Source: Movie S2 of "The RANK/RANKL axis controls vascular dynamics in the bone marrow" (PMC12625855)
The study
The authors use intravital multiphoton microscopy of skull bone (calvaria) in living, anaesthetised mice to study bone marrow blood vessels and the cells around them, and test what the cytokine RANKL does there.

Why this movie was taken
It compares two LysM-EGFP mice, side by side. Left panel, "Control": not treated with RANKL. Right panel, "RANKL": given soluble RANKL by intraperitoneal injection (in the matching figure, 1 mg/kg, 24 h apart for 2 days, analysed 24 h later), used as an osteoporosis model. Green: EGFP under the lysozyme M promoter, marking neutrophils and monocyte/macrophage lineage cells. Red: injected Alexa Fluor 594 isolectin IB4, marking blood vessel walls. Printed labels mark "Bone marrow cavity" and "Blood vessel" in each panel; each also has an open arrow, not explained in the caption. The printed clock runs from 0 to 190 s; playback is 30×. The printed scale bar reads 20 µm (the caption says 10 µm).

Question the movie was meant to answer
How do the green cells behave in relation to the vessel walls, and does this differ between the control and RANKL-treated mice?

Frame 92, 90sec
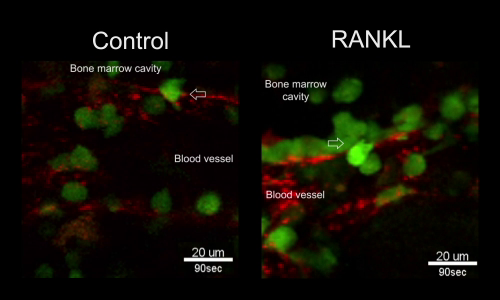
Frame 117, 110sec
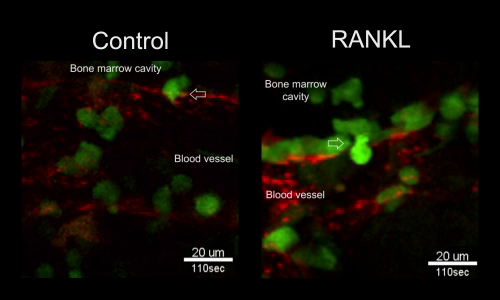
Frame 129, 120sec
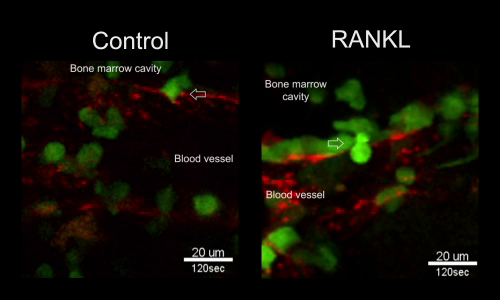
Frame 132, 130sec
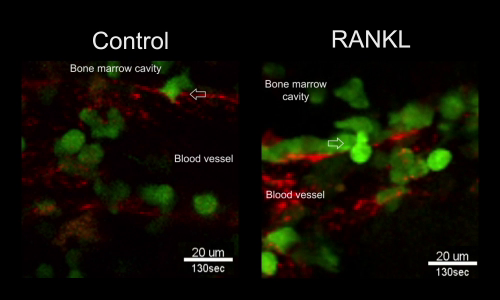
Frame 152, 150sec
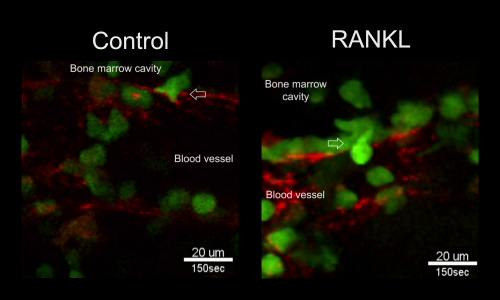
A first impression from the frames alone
A myeloid cell enters the marrow from the blood through a narrow waist that stays at the wall. Seen: the cell is luminal until about 90 s, forms a small head beyond the gap by 110 s, and keeps a large luminal body to about 150 s. That body then empties into the marrow-side head from 160 to 190 s, leaving a small nub. The waist stays at the wall while volume moves across it, which is stronger evidence for real passage than overlap in depth. Known: myeloid cells normally leave marrow through sinusoids, although aged neutrophils return. Inference: diapedesis into marrow, in the direction that could supply osteoclast precursors under RANKL if the cell is a monocyte.

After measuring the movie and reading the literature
White blood cell squeezes from blood into marrow
In the RANKL-treated mouse one bright white blood cell squeezes from the vessel into the bone marrow past a narrow neck near the vessel wall; it is the very cell the authors show in their figure, and the one arrowed cell in the untreated mouse also crosses.

What cannot be tested comes first. The movie shows one plane, without a junction marker or a cell-type marker, so passage in depth, route and cell identity stay open. A test of signal conservation came out partly against the reading: bright signal in fixed boxes falls 29% from 160 to 190 s and 43% from 140 s.

White blood cells cross vessel walls by pushing a process through the endothelium and letting the body follow. The first reader saw this in the RANKL-treated mouse, and the pixels mostly agree, for 1 of 1 arrowed cell. The cell lies against the luminal side of the wall from the start, with changing protrusions at a gap in the lectin stain. Up to 100 s no more than a fifth of its area is beyond the fitted wall line. A head appears by 110 s (0.31), advances and partly retracts to 150 s, then the body follows: 0.43 at 160 s, 0.54 at 170, 0.80 at 180 and 1.00 at 190 s. Drift is excluded. A clear pinch is measurable in three images, at 140, 160 and 170 s, 3.4-4.7 um wide and near the wall; elsewhere it is a narrow head on a wide body. The panel has only 20 distinct images, 10 s apart.

Ordinary diapedesis into marrow is the best explanation, about 85% likely. Head and body are continuous in all eight images from 110 to 180 s, and about 60% of the bright signal lost from the lumen side reappears on the marrow side. A tilt out of focus would explain the rest, but so could partial passage in depth.

Cause is untested. The reporter marks neutrophils as well as monocytes, and aged neutrophils are known to return to marrow. The one arrowed control cell also crosses, from 0.00 to 0.94, so entry is not specific to RANKL, and one crossing per panel says nothing about rates.

The event is what the movie was published to show. The text calls it direct evidence of transluminal migration, and Fig. 2D enlarges and arrows this same cell. The other migration figures, 3, 4, 6, S3 and S8, give counts or snapshots of transferred cells. Exchange of osteoclast precursors between blood and marrow was already known. All that is left is the neck width and transfer timing of one cell. The finding is real, but it is the paper's own result, and I score it low.

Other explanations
1. Passing above or below the wall in depth, or leaving the focal plane as it moves. For: no z-stack; bright signal falls 29-43% late. Against: overlap alone would not be expected to give a neck near the wall and a reciprocal lobe change. About 8%. A real crossing with some tilt out of focus also explains the loss.
2. Two cells exchanging apparent brightness. For: dim cells lie on the marrow side from frame 1 and touch the head; signal not conserved. Against: head and body are continuous in 8 of 8 images from 110 to 180 s, and a dim neighbour stays separately visible at the end. About 5%.
3. A marrow cell probing the lumen (exit). Against: the bulk moves the other way. About 2%.
4. Drift or spliced frames: drift excluded; held frames exist but do not make the sequence.
Identity rival, not ranked: neutrophil versus monocyte cannot be separated here.

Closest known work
PMC12625855 (source, opened): nearest; the same cell and the same conclusion. What is left is only the neck width and the timing of transfer in one cell.
PMC6443987 (opened at passages): review; osteoclast precursors exchange in both directions between blood and marrow under S1P control. The passages read do not describe a single-cell neck.
PMC6767022 (opened at passages): aged CXCR4-high neutrophils return from blood to marrow; same direction, supports a neutrophil alternative.
PMC11196655 (opened at passages): 3D intravital neutrophil diapedesis through junctions or pores in cremaster and omentum; general mechanism, other tissue.
PMC8202015 (opened at passages): two-photon imaging of neutrophils in skull marrow, focused on release and retention.
PMC4325232 (search abstract only): blood stem cells cross into marrow; other cell type.

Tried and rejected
Drift as cause (rejected). Repeated frames (real, lower time resolution only). Threshold dependence (crossing holds, pinch is fragile; a check's waist search was dominated by the tip of the head and not used). Signal conservation (came out partly against, 29-43% lost late; a lower-left reference cell group also rises and falls between 123 and 167, so brightness is not a stable measure). Control panel as a negative (not negative; its 151 s value at the lower threshold is a merged passing cell). Movie S1 as a test (no labelled myeloid cells). Rates between panels were not compared: one arrowed crossing each, unequal sampling and display brightness. Ten micrometres for the printed bar was rejected because cells would then be only about 4-5 um wide.

